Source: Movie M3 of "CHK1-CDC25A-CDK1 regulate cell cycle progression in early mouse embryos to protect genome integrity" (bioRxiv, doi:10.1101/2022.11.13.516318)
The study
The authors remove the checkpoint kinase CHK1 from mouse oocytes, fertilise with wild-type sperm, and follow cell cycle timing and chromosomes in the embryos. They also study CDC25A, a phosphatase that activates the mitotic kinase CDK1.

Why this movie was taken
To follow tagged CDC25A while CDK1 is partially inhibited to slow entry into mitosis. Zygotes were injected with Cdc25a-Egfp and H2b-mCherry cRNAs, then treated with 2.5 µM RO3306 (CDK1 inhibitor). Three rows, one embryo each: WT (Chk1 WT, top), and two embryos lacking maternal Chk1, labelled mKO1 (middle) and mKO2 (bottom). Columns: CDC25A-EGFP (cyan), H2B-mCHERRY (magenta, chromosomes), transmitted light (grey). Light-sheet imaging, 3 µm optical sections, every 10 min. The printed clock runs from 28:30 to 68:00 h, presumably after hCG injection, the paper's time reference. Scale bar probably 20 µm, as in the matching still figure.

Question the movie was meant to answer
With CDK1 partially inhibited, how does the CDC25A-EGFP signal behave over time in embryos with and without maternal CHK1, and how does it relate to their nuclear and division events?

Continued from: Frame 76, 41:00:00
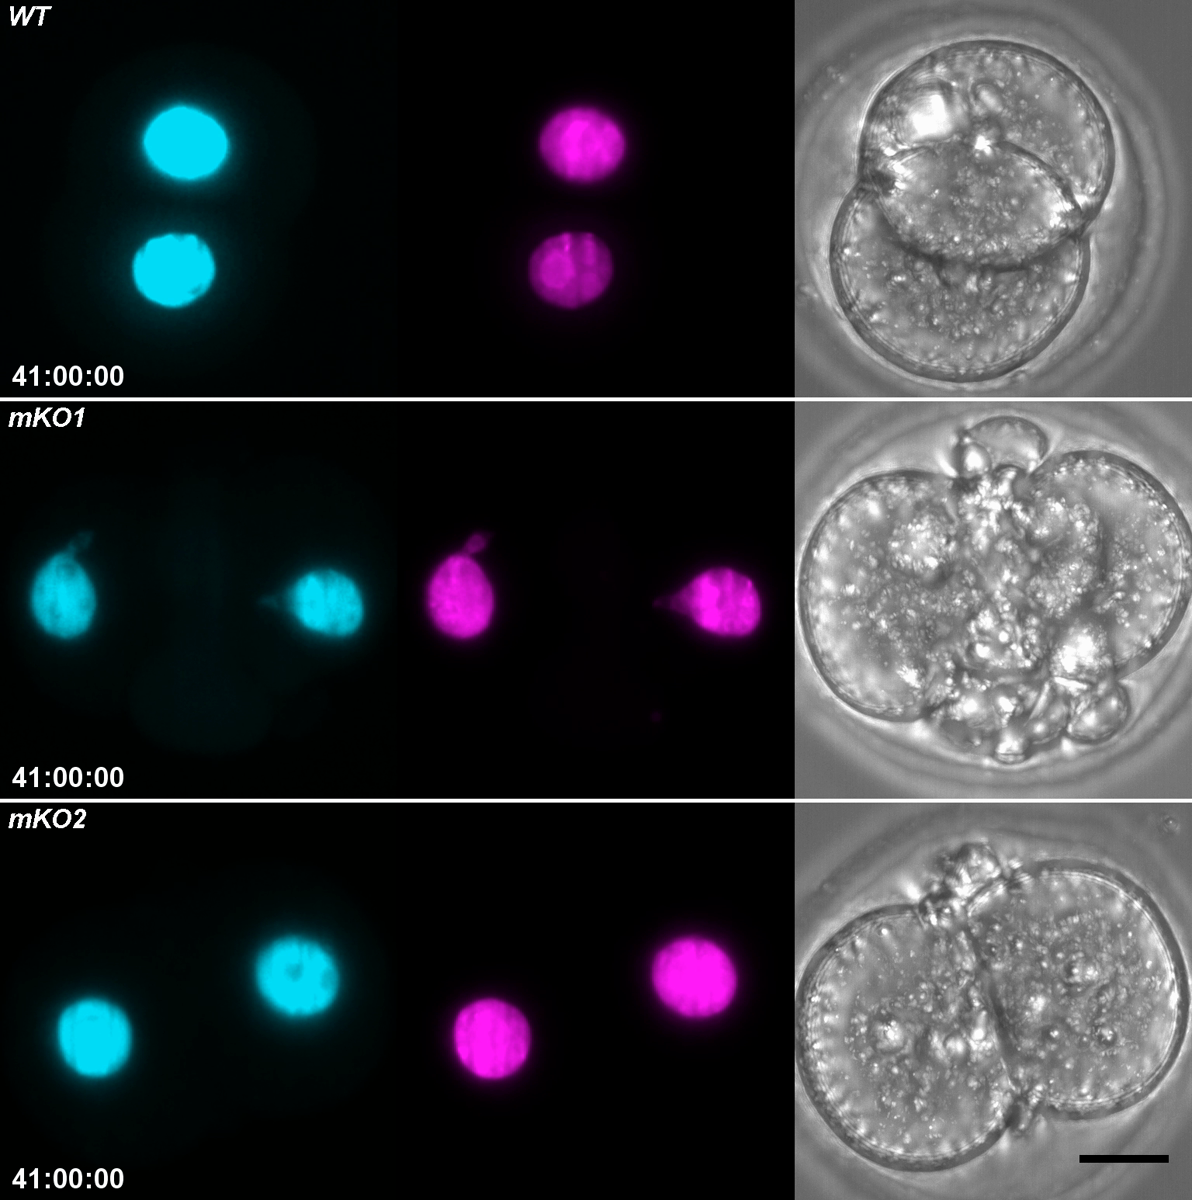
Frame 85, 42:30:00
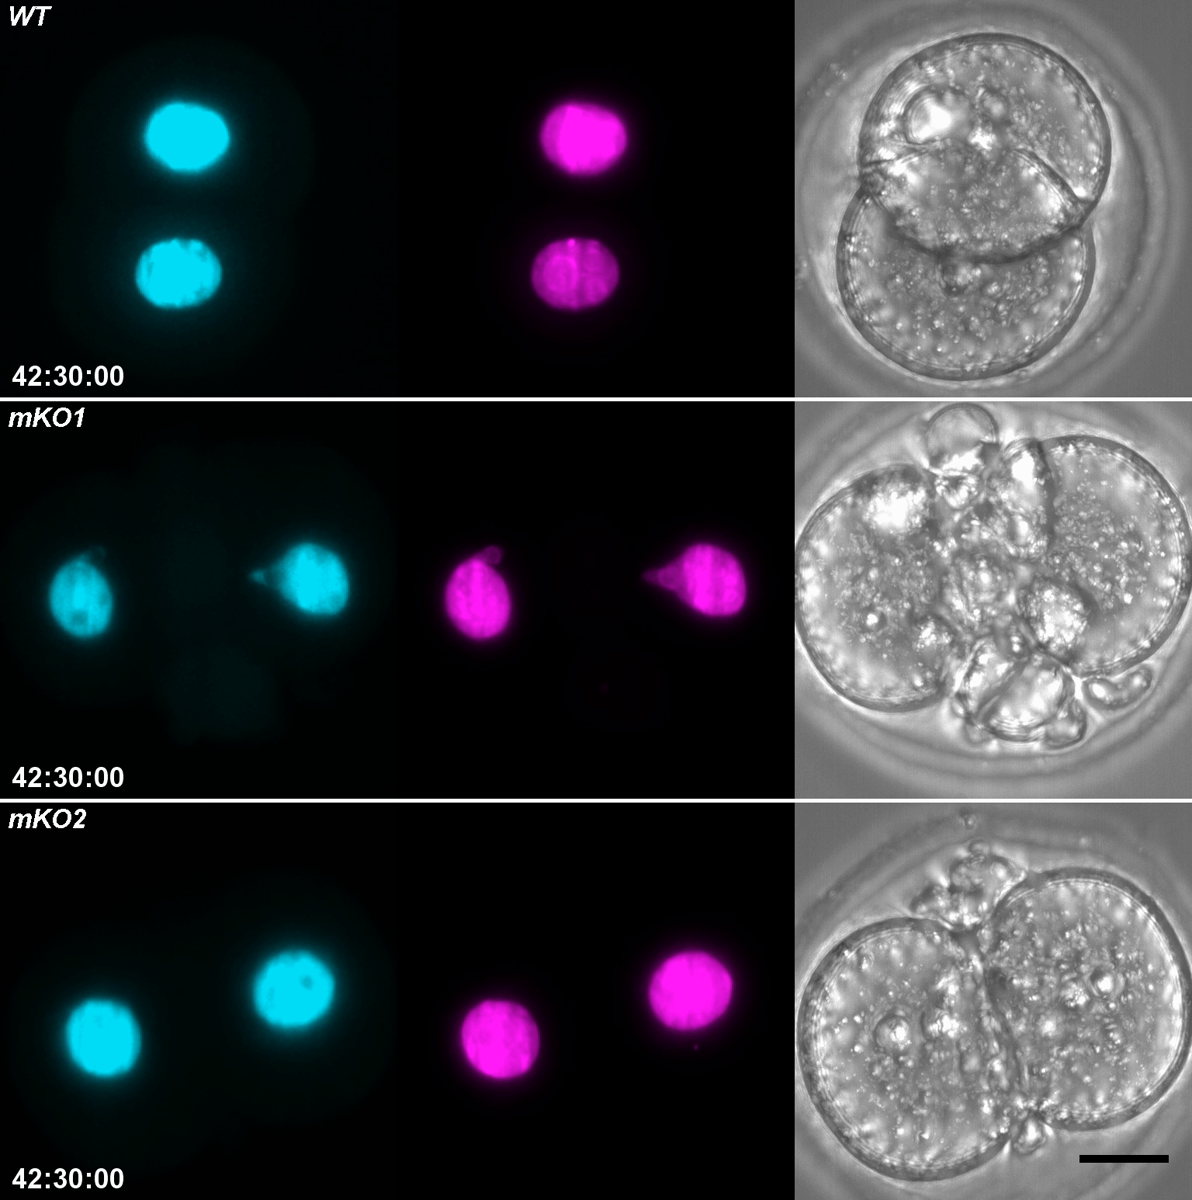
All three embryos remain in two-cell interphase, with rounded nuclei that show no condensation or envelope breakdown. CDC25A therefore sits high in the WT and mKO2 nuclei for hours without triggering mitosis. These cells may still be replicating DNA or in G2, and RO3306 may also hold CDK1 down.

The WT nuclei begin to come off the display ceiling by about 42:20, both by a few percent, while mKO2's stay put. A slow net loss may be starting in WT, but the change is still small. H2B brightens in both WT nuclei together, so that rise is not evidence of unequal histone inheritance.

mKO1 reorganises its cleft most clearly between 41:30 and 41:50: crowded blebs resolve into separate rounded and elongated bodies, and the lobes become better defined. One body holds faint, diffuse CDC25A without an H2B-positive nucleus, so it is probably an anucleate cytoplasmic fragment, unless the haze is autofluorescence. The beak, now knobbed at its tip, and the sister's bead persist, still CDC25A-positive.

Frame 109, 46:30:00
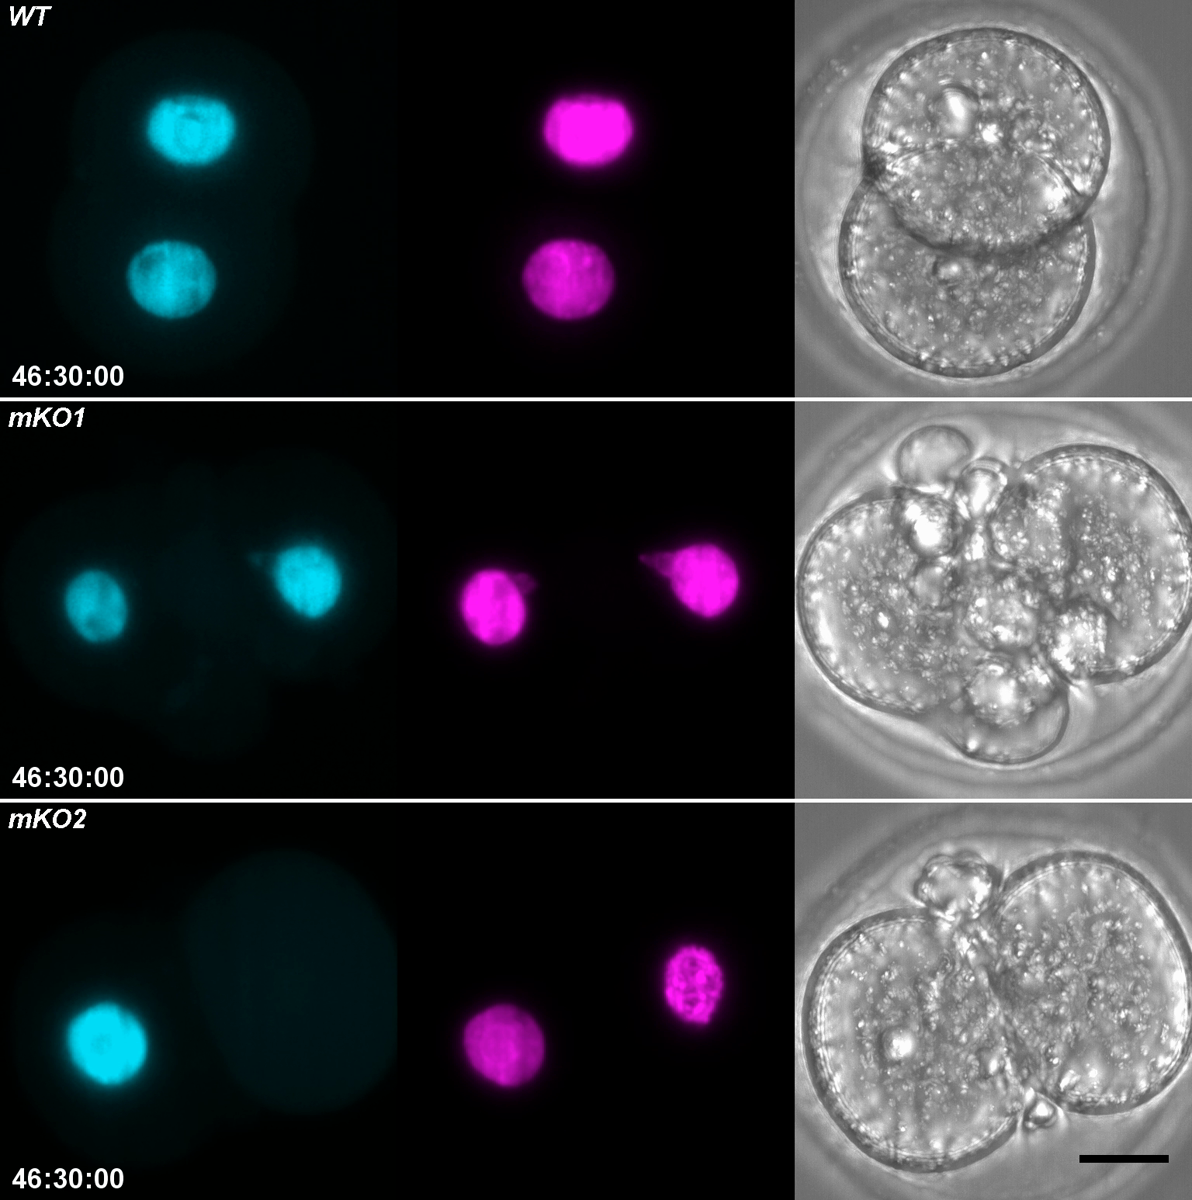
One mKO2 blastomere is entering its second mitosis, and its CDC25A leaves the nucleus before the chromatin compacts. The nucleus dims slightly by 45:10. By 45:50 about two thirds of its signal is gone and the cytoplasmic haze has risen, yet H2B still fills a full-sized round nucleus; its signal is near the display ceiling, so fine early condensation could be hidden. By 46:30 the chromatin has shrunk into condensed clumps and CDC25A is even through the cell, suggesting envelope breakdown. This repeats the graded release seen in the zygotes, but more slowly. Net export, or reduced import, could bring CDC25A to cytoplasmic CDK1 and help trigger entry, although early CDK1 activity could itself drive the exit. Some degradation is not excluded.

Its sister stays in interphase with bright nuclear CDC25A, so timing is set within each blastomere.

Both WT nuclei have fallen clearly below the display ceiling, the lower one further, and mKO1's beaded nucleus dims too. Faint WT cytoplasmic haze is slightly clearer, perhaps slow redistribution, but neither embryo condenses chromosomes.

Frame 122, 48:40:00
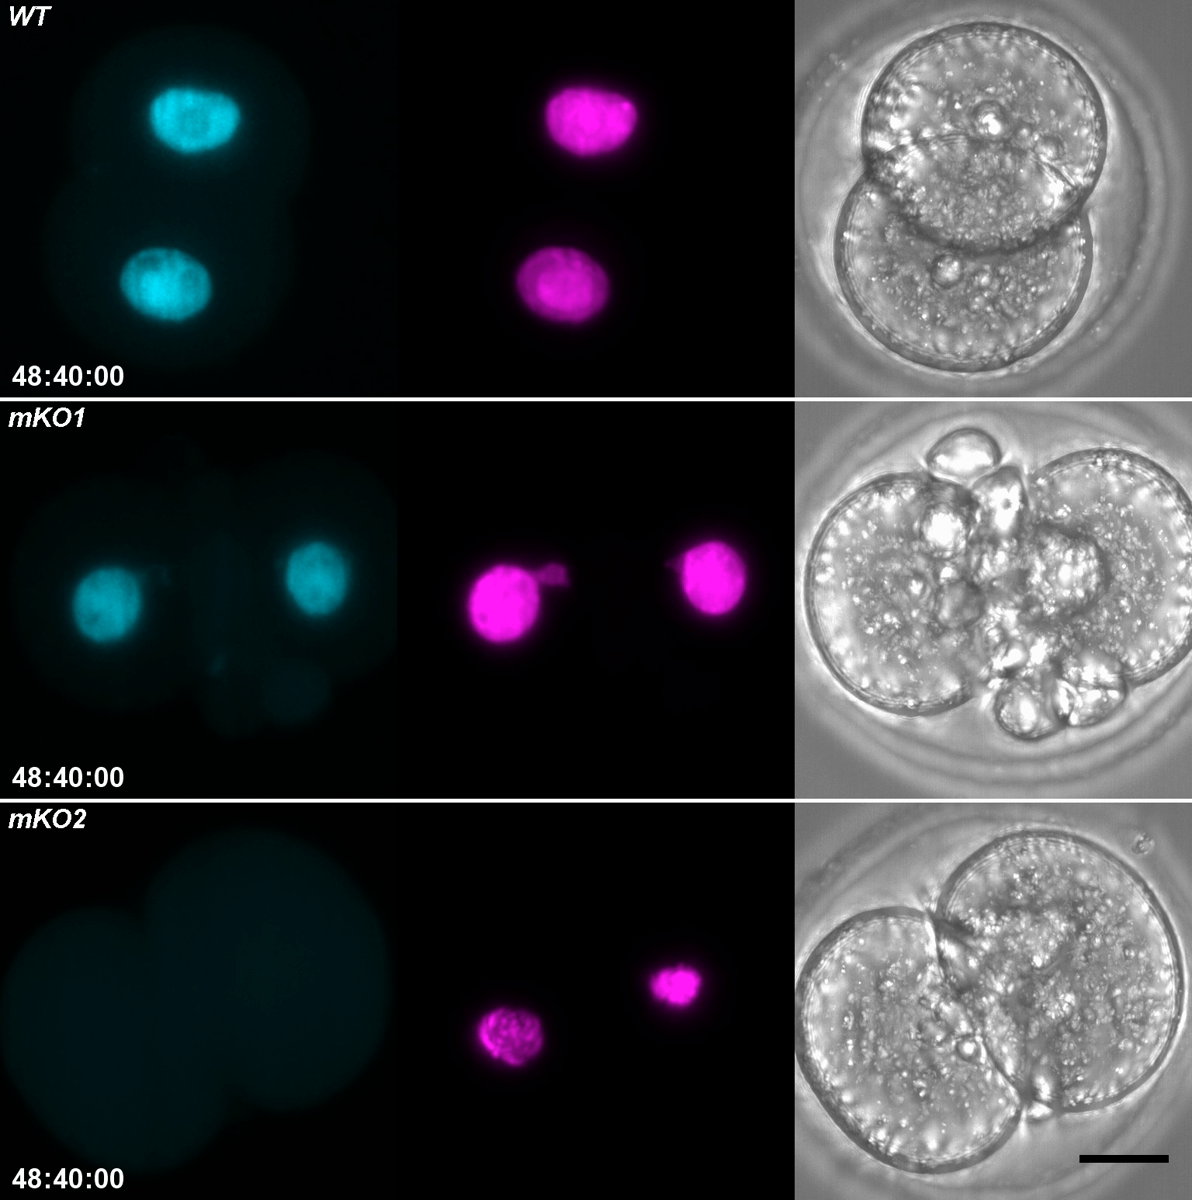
The second mKO2 blastomere now enters mitosis about 2 h after its sister and repeats the same order of events. Its nuclear CDC25A is still high at 47:10, clearly falls by 47:30 while H2B remains smooth, and is nearly gone by 48:00. Chromatin becomes grainy by 48:00 and thread-like at 48:20, within a round, full-sized outline; only by 48:40 has it shrunk. As its cytoplasmic haze rises to its sister's level, net nuclear exit fits better than destruction alone, though spreading through a far larger volume could hide some degradation. The repeat strengthens a link between CDC25A relocation and CDK1 activation, without showing which starts first.

Its sister gathers its chromosomes into a compact group by about 47:30 but has not separated them, probably because the spindle checkpoint is unsatisfied.

WT and mKO1 remain in interphase, so lacking maternal CHK1 does not by itself set a common entry time. mKO1's beaked nucleus loses some CDC25A and its beak looks shorter, perhaps partly through rotation.

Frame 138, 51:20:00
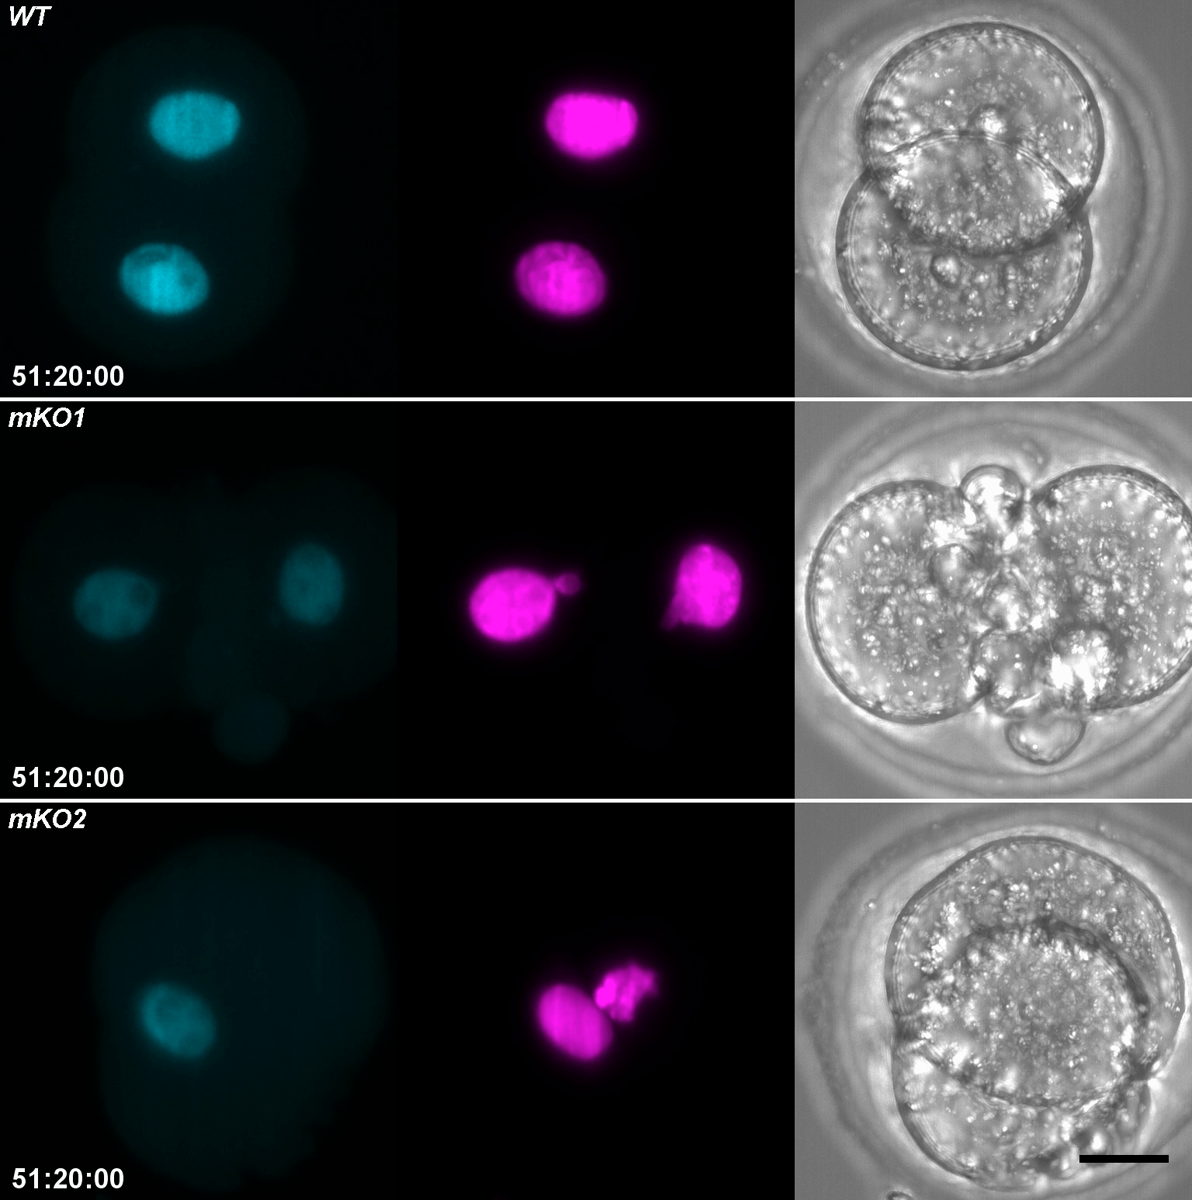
One mKO2 blastomere has left its second mitosis while the other remains in it. The cell that leaves is the later entrant: its chromosomes can be followed at each time point as the embryo turns. They form an elongated plate of about 22 µm by 50:00, shorten and smooth from 50:20, and fill a broad oval nucleus that takes up CDC25A from 51:00, so a working envelope has reformed. That puts this cell in mitosis for about 2.5 h, whereas its partner has already been held for nearly 5 h. I cannot see two separating sister sets. The chromosomes may have decondensed without dividing (mitotic slippage), or a sister nucleus may lie behind, because the cells overlap. The partner's irregular, CDC25A-free chromosomes suggest continued spindle-checkpoint arrest.

Both mKO1 nuclei lose about half of their CDC25A while H2B stays smooth and bright. This is slower than mKO2's pre-mitotic loss and could be turnover or slow export. The beak is prominent again, so its earlier shortening was probably rotation. WT nuclei lose roughly a fifth and stay in interphase, so gradual loss is not unique to CHK1 loss.

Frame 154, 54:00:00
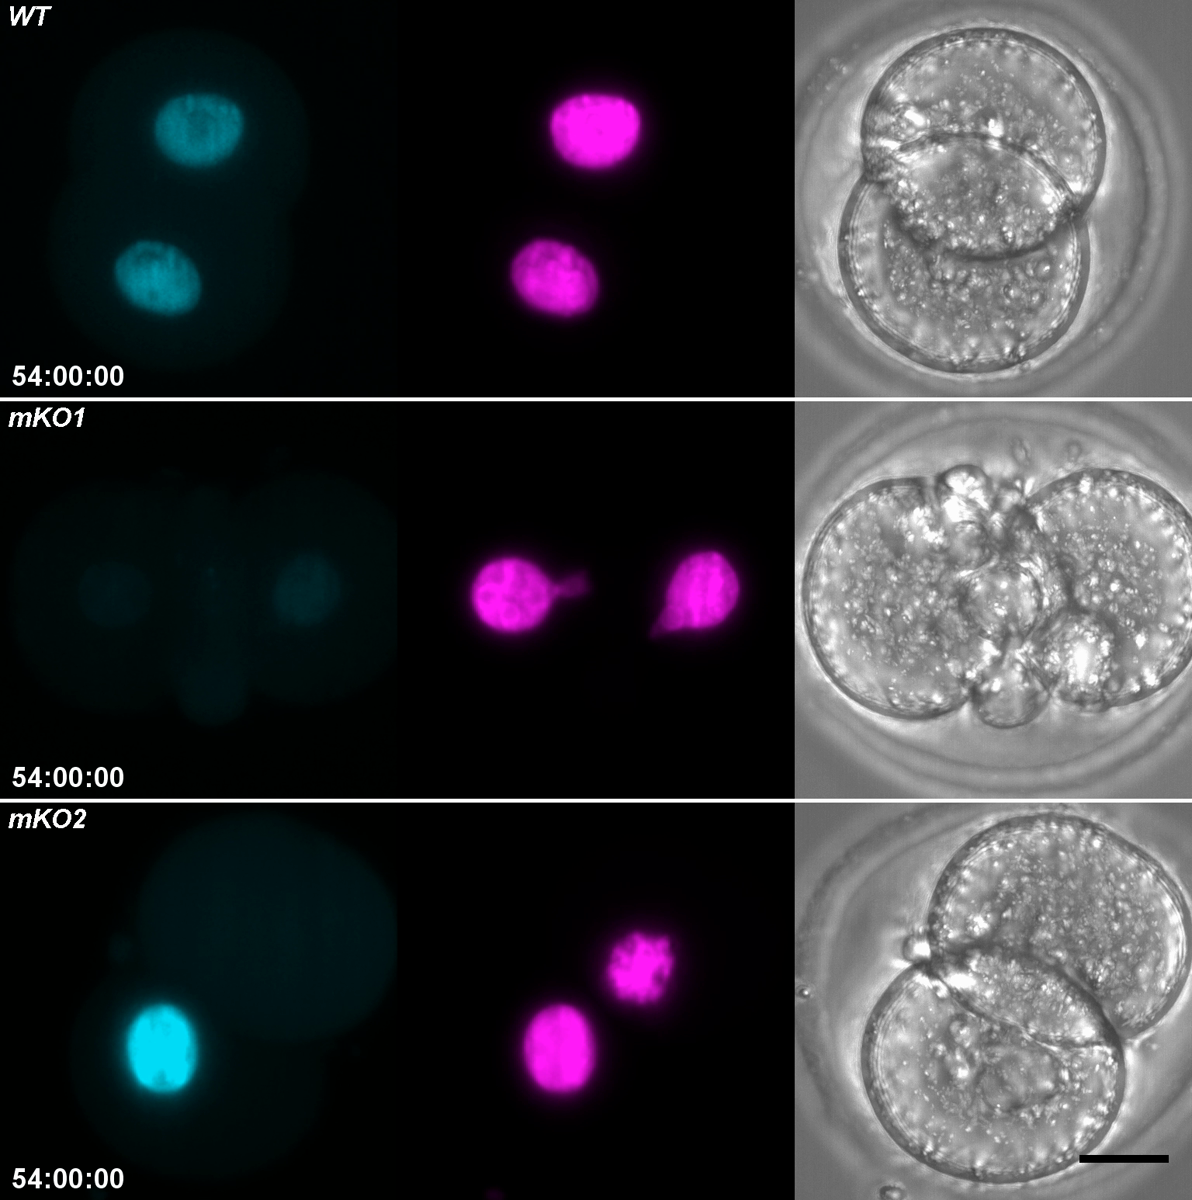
The exiting mKO2 blastomere probably slipped out of mitosis without dividing. The embryo has turned so that its two cells lie more side by side, and the exited cell shows one large nucleus and no new furrow. No sister nucleus emerges, so that alternative from my last note weakens; slippage would leave the nucleus with doubled DNA. Its CDC25A refills fastest from 51:20 to 52:10, then reaches the display ceiling, while this cell's cytoplasm becomes darker than its partner's. That favours import of the dispersed pool, with some new translation possible.

The partner's chromosomes spread into a spiky, rosette-like group, perhaps a spindle seen end-on, with CDC25A still diffuse. It has been in mitosis about 7.5 h, since 46:30, consistent with checkpoint arrest.

In mKO1, the beaded nucleus's CDC25A sinks almost to the cytoplasmic haze, and its H2B turns patchy from about 53:10. Early condensation is possible, but the full-sized outline persists. WT nuclei also keep dimming slowly, without condensing.

